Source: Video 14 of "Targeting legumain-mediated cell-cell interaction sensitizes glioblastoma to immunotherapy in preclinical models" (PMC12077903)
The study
The authors ask what LGMN made by tumour-associated macrophages does in the macrophages themselves and in glioblastoma cells, using cultured cells, inhibitors, shRNA knockdown and mouse tumours.

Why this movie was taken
It is one of three movies (13-15) comparing human THP1 macrophages carrying a control shRNA or one of two LGMN shRNAs. From the order, this is probably the first LGMN shRNA (#11), but no label confirms it. THP1 cells were differentiated with phorbol ester, plated in a 96-well plate and filmed in an Incucyte, one image every 15 min for 24 h; the 97 frames fit this. There is one panel: a grey image with coloured circles and lines overlaid by the tracking software TrackMate. These are not fluorescent markers. The colours run from blue at left to red at right; their meaning is not stated. No clock or scale bar is shown.

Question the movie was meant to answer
How do these macrophages move over the recording, and how fast, for comparison with the other shRNA conditions?

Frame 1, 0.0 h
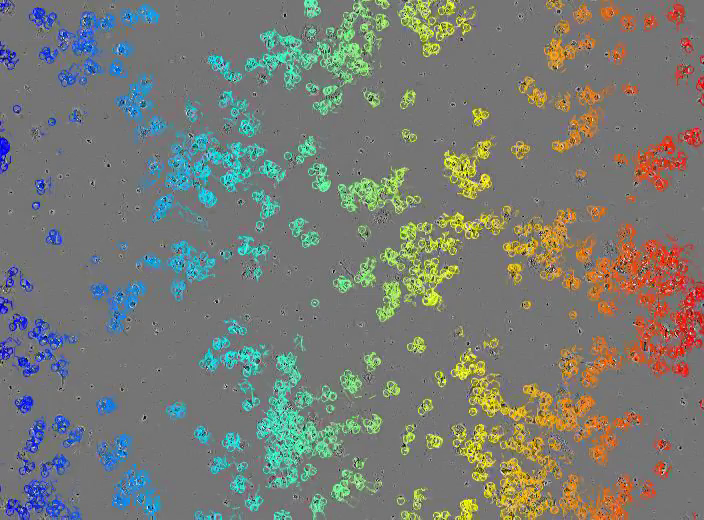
The cells are human THP1 monocytes that phorbol ester has pushed into a macrophage-like state, in which they stop dividing for the most part and stick to plastic through integrins. Macrophages of this kind crawl by extending actin-rich protrusions, gripping the substrate and retracting the rear; without an imposed gradient, they would be expected to wander rather than travel together. These cells carry an shRNA, probably LGMN #11, meant to lower legumain, an asparaginyl endopeptidase that works mainly in lysosomes and can also be secreted. The experiment asks whether losing it changes macrophage motility, which needs the control movie to answer.

At the start, the macrophages sit in loose islands and small groups, with single cells scattered across bare plastic between them. This patchiness probably reflects uneven settling and cell-cell adhesion, and it means crowded cells have neighbours in their way while isolated ones have free space. Tracks are already drawn at time zero, so they probably show paths from later frames and are not evidence of movement yet. Several circles often crowd one small group, and a few cell clumps carry none, so circles cannot be read as an exact cell count. The overlay hue follows position across the well, not an evident difference in cell state.

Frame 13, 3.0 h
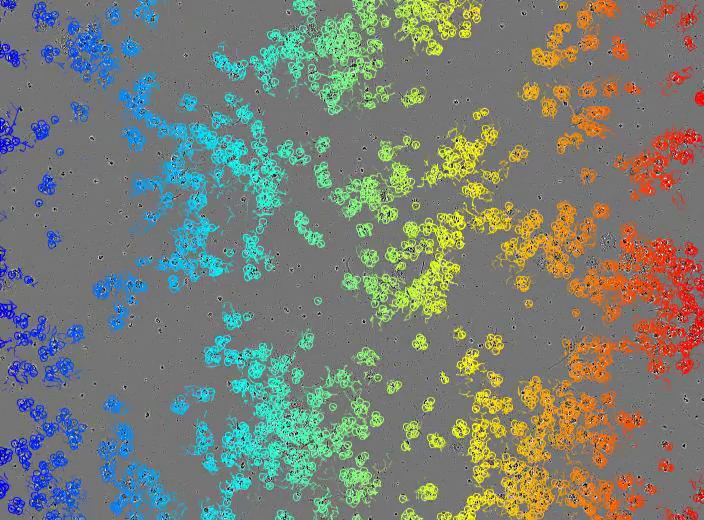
The macrophages are reshuffling locally rather than travelling together, and already taking up more of the plastic. Over these 3 h the islands keep their general places while their edges change. In the left-centre of the field, two neighbouring islands become linked as cells occupy the gap between them, and a small group on the same side joins its larger neighbour into a continuous strand. The crowded lower-centre island extends outward. No common direction emerges, which fits undirected crawling with repeated protrusion and retraction, although actin and adhesions are not visible here.

The area under the tracking marks rises from about 20% to 28% of the field, in all quarters and most where cells are already crowded. Several isolated cells and small clusters hardly change position: groups that stay separate throughout end typically a third of a circle's width from where they began. Free space alone therefore does not make these cells roam. Contact with neighbours or local secreted signals might promote movement in islands, but crowding also makes it easier for tracking to swap cell identities. Whether lowering LGMN alters this behaviour cannot be judged without the control.

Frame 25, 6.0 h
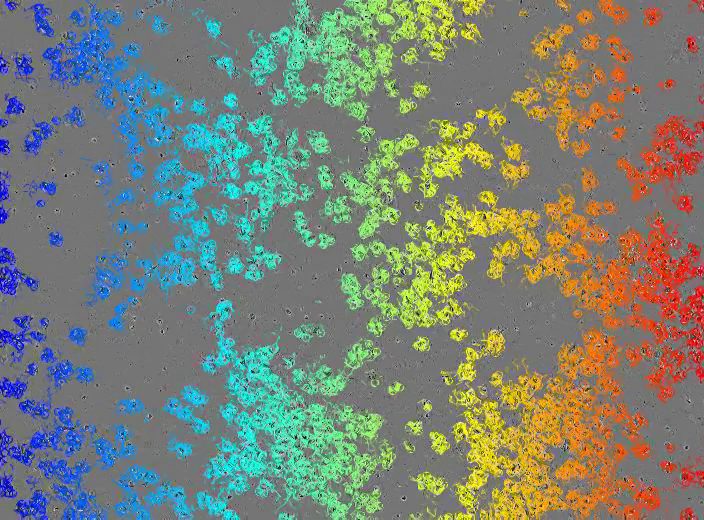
The macrophages keep exchanging neighbours at island borders, with no shared direction of travel. Between the two central islands, a small group lying in the gap joins the lower island within the first hour and remains with it, leaving clearer space below the upper one. By about 5 h, cells bridge the upper edge of the lower left-centre island and a nearby group, and that thin link still holds at 6 h. At the upper right, formerly separate clusters draw into a looser network. Short, repeatedly redirected crawling could produce these changes, with adhesion probably holding cells together for a while after they meet.

Motility remains uneven: an isolated cluster at the right barely shifts. Yet groups that stay isolated typically widen by about a quarter where they are, and the marked area climbs from about 28% to 36% of the field. Growth in place, and not only migration, is therefore filling the plastic. Circles also become denser in many islands; these cells should divide little, so spreading that gives each cell several detections is a likelier cause than proliferation. Such splitting could distort measured speeds.

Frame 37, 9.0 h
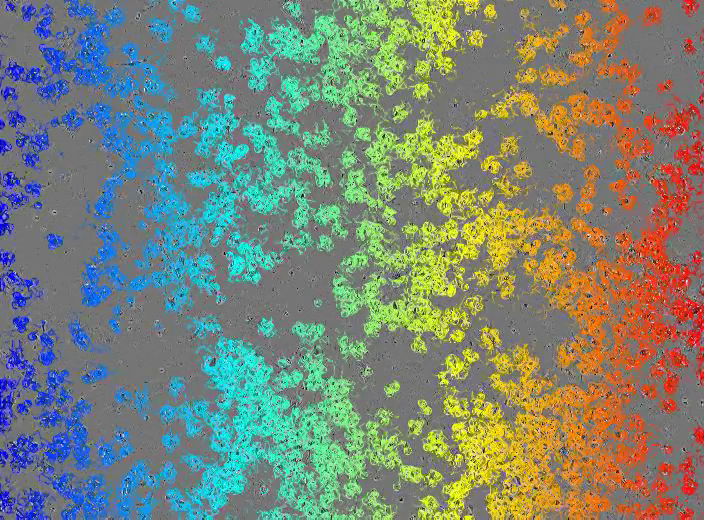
The macrophages are closing gaps between islands more readily than they venture onto open plastic: bare ground lying between cells fills more often than ground equally near a cell but facing open space. Along the right edge, the upper and middle islands extend toward each other and form a nearly continuous band by 9 h. Just below, cells also fill much of the space between the middle and lower islands, while the wider clearing beside them stays mostly open. Short-range crawling from both sides would suffice; adhesion or local chemoattractants may help hold the bridges, but neither is visible here.

Contacts are also reversible: the narrow column above the lower left-centre island shortens and breaks up by about 7 h. An isolated group at the far left still barely moves.

The sideways lurch of the whole field at 8 h, undone by 8.5 h, is not crawling: debris moves with it by about one circle's width, so it adds a false step to every track. Denser circles do not demonstrate more cells, and tracking in the merged islands is now more prone to identity swaps.

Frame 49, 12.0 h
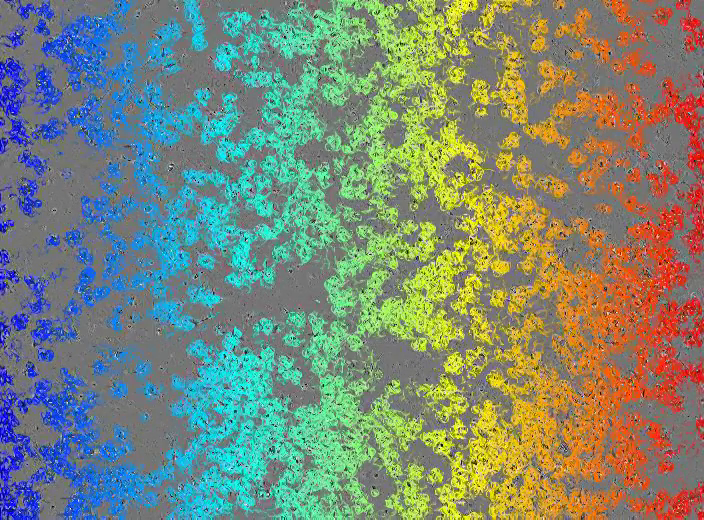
The macrophages are converting separate islands into a more connected network, mostly by occupying the gaps between neighbours. Cells accumulate between the lower-centre and central islands until, by 12 h, only a narrow strip parts them, crossed in places. Cells also occupy much of the clearing between the central and right-hand islands, which goes from about a quarter to three-fifths filled. Both gaps close over hours without a coherent advancing front, as expected if cells on either side crawl independently and linger where they meet.

Spreading and withdrawal elsewhere show that cells are not simply clumping. The left-hand island beside the far-left clearing breaks into smaller groups, the right-edge band thins and opens on its inner side, and a new bare patch clears within the right-hand cells by about 11.5 h. The sparsest regions now gain most, yet the isolated group at the far left still barely moves.

Denser circles probably overstate how much cells fill the gaps, since spread cells may be detected repeatedly; lines drawn ahead of the cells add to this. Whether LGMN loss matters here still needs the control.

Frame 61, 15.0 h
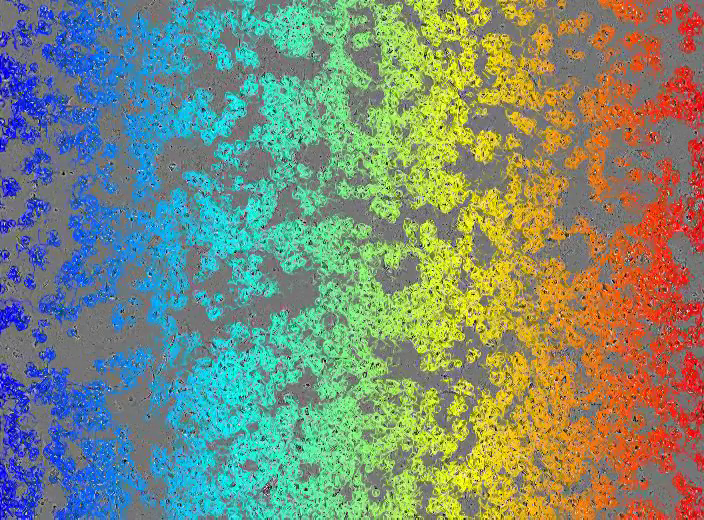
The macrophages are joining their islands into a mesh that encloses bare patches of plastic. The lower-centre and central islands merge by about 13.5 h. Near the centre, cells first draw out of a small area, widening it until about 14 h, while others extend around it; by about 14.5-15 h they nearly surround it and it is still empty. Just to its right, scattered cells become an almost continuous bridge to the right-hand islands by about 14 h. Meanwhile the cleft above narrows but stays open, so the macrophages do not simply fill the nearest space. Probably they crawl along or linger beside neighbours, through adhesion or local signals, more readily than they cross bare plastic.

Cells also fill about half of the upper-left clearing, and the lower-left island spreads outward, narrowing the clearings above and beside it. The bare patch within the right-hand cells stays clear throughout. Far-left groups and much of the upper right remain sparser than the rest but are filling too; at the far left the marked area rises from about 37% to 53%. Cell flattening, with extra detections per cell, could account for part of the apparent expansion.

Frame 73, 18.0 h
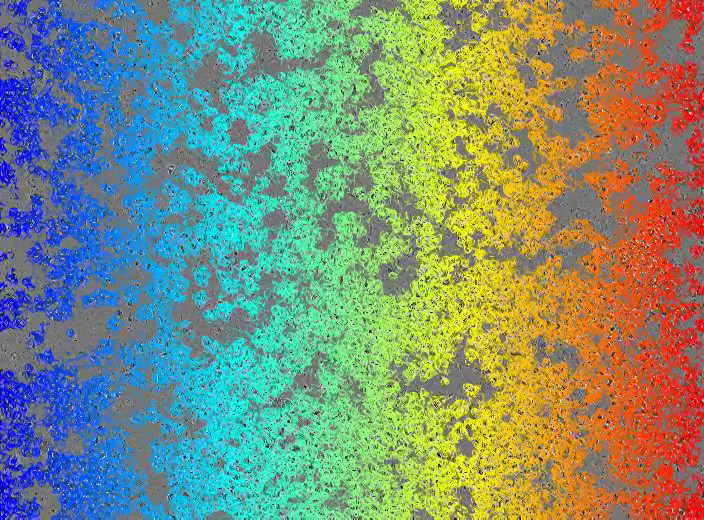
The macrophages are now covering plastic in every part of the field, with the sparser areas gaining most. The far-left groups continue to broaden and link into larger patches, as they had been doing since about noon of the recording at 12 h, and the upper-right groups also grow together. Left of centre, cells from several sides break a broad clearing into small pockets by about 17 h. The cleft above the enclosed clearing, open until now, is crossed too: cells bridge its right part from about 16.5 h, leaving separate pockets.

Yet the small enclosed clearing nearby remains at 18 h, with only a cell or two inside it, so being surrounded does not ensure filling. Undirected crawling with local adhesion could explain this unevenness.

The marked area rises from about 61% to 72%, only slightly faster than in earlier hours, so this is a steady field-wide gain and not a sudden wave. Its presence in distant regions suggests that cells are also flattening, or being detected several times each, rather than only migrating from crowded islands. Arrival from outside the field or some residual division cannot be excluded, so covered area is a poor proxy for speed.

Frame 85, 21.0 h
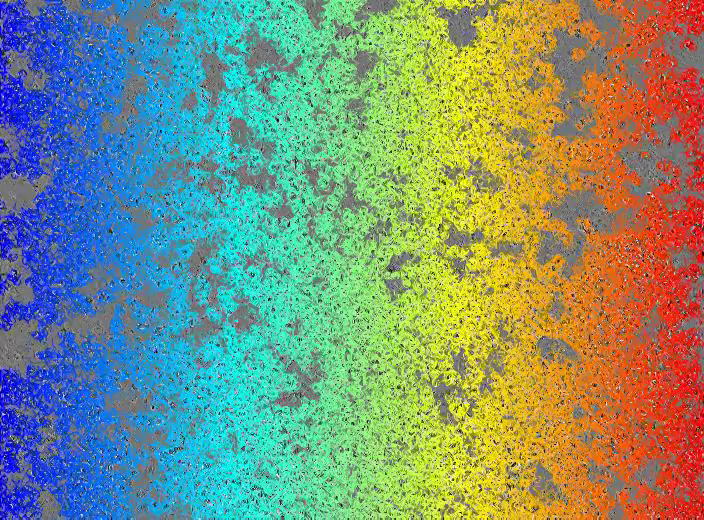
The macrophages are breaking most remaining clearings into pockets, mainly by advancing in from their rims. At the left, cells extend into the broad clearing from above and below and interrupt it by about 20 h, leaving bare plastic mostly at its outer end. The cross-shaped clearing below centre loses its side arms and is reduced to narrow slits by 21 h. The small central clearing that resisted filling is now split by a bridge of cells, so its persistence was a delay rather than a stable exclusion.

This still looks like local crawling and spreading, without a shared direction. The pocket left of the lower centre widens from about 20.25 h, and large upper-right gaps persist, so cells also retreat or fail to enter.

At 20 h the whole field lurches sideways by about one circle's width and comes back within the hour, as it did at 8 h. This is movement of the plate or stage, not of macrophages; it briefly blurs the clearings and puts a false step into the tracks. With so little free plastic, cells probably obstruct one another more and identity swaps become likelier, making late speeds harder to interpret.

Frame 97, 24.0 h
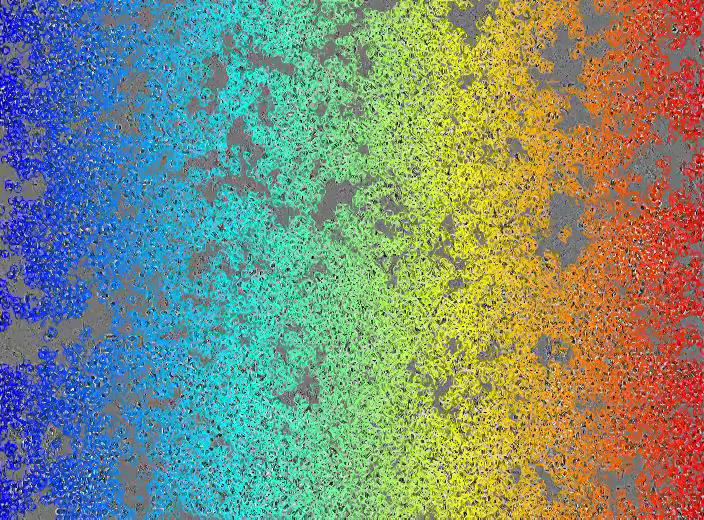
The macrophages end the recording as a nearly continuous but still shifting sheet, in which filling and reopening run side by side. Just above the centre, cells draw apart from about 21.25 h and enlarge a small gap into a pocket that is clear by 22 h and still clear at 24 h. At the far left, they withdraw from the middle of the broad clearing by about 22.5 h, reopening the passage that cells had interrupted. Meanwhile, cells fill part of the left-centre pocket, most visibly after 23 h, and the small central clearing narrows to slits.

This exchange still fits undirected crawling, with cells probably clustering through adhesion as neighbouring gaps open; rounding or reduced spreading could also expose plastic.

The final thinning need not mean cell loss: track lines fade from about 22.5 h while circles remain, because the lines show upcoming movement and the recording is running out. The movie shows persistent local motility, but average speed and any LGMN effect require the track measurements and control.

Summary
PMA-differentiated THP1 macrophages grip plastic through integrins and crawl by actin-driven protrusion and rear retraction; neither is visible here. These cells carry an LGMN shRNA, probably #11. At 0 h they sit in separate islands with bare plastic between. From the start two things run together: cells rearrange at island borders, joining and sometimes parting again, and the area under the tracking marks grows steadily, from about 20% of the field to 36% at 6 h, 51% at 12 h, 72% at 18 h and just over 80% by 22 h. Up to 6 h several isolated groups widen but barely move. From 6 to 15 h neighbouring islands bridge into a mesh around bare clearings, and after about 9 h the sparser regions gain most. By 21-24 h the macrophages form a nearly continuous sheet whose pockets still open and close.

Undirected crawling with temporary adhesion could explain the local exchanges. The field-wide gain is too widespread to attribute to migration alone: flattening, late attachment, residual division, arrival from outside the field and repeated detection of single cells could all contribute. The overlay cannot separate these.

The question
Partly answered. The macrophages move locally and unevenly, without a shared direction. Islands exchange cells at their borders between 0 and 6 h, gaps are bridged by 9-13 h, and pockets are still being remodelled at 18-24 h. Groups that stay isolated typically shift by only a third to a half of a tracking circle's width in 3 h early on, but this says little about cells inside islands. Early frames are the most trustworthy, because groups are separate; later crowding makes identity swaps and duplicate detections likely.

How fast they move is not answered. There is no scale bar, individual cells cannot be followed reliably by eye, and covered area does not measure speed. The whole field also jumps by about one circle's width at 8 h and 20 h and then returns, which adds false steps unless it is corrected. The two companion movies, one of them probably the control, start at other densities and fill similarly, about four- to fivefold, so filling alone shows no obvious LGMN effect. In other work, lowering LGMN roughly halved Transwell passage of PMA-treated THP-1 cells (PMC6930372); whether crawling slows here needs calibrated tracks from all three conditions.

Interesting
First, marked area grows about fourfold although PMA sharply reduces S-phase entry and blocks division in THP-1 cells, apart from a resistant minority (PMC7347797). Spreading, late attachment, incomplete differentiation or over-detection could explain it. I am confident that overlay coverage grows, and that some of this happens in place, but unsure of the cause. Nuclear labelling with EdU and membrane segmentation would separate cell number from cell area.

Second, in the first 9 h bare ground between cells fills more often than ground equally near a cell but facing open space, while some isolated groups stay put for hours. Contact or secreted chemoattractants might favour movement near other cells, though having cells on both sides could produce the same pattern. My confidence in a signal is low. Plating at graded densities, with conditioned medium or chemokine-receptor blockade, would test this.

Third, some clearings persist for hours and others reopen, such as the pocket just above the centre after about 21 h. This could reflect adhesive clustering, retraction or uneven substrate. I am fairly sure of the reopening, not of its mechanism. Uniform matrix coating, adhesion blockade and sparse fluorescent labelling would discriminate among these.

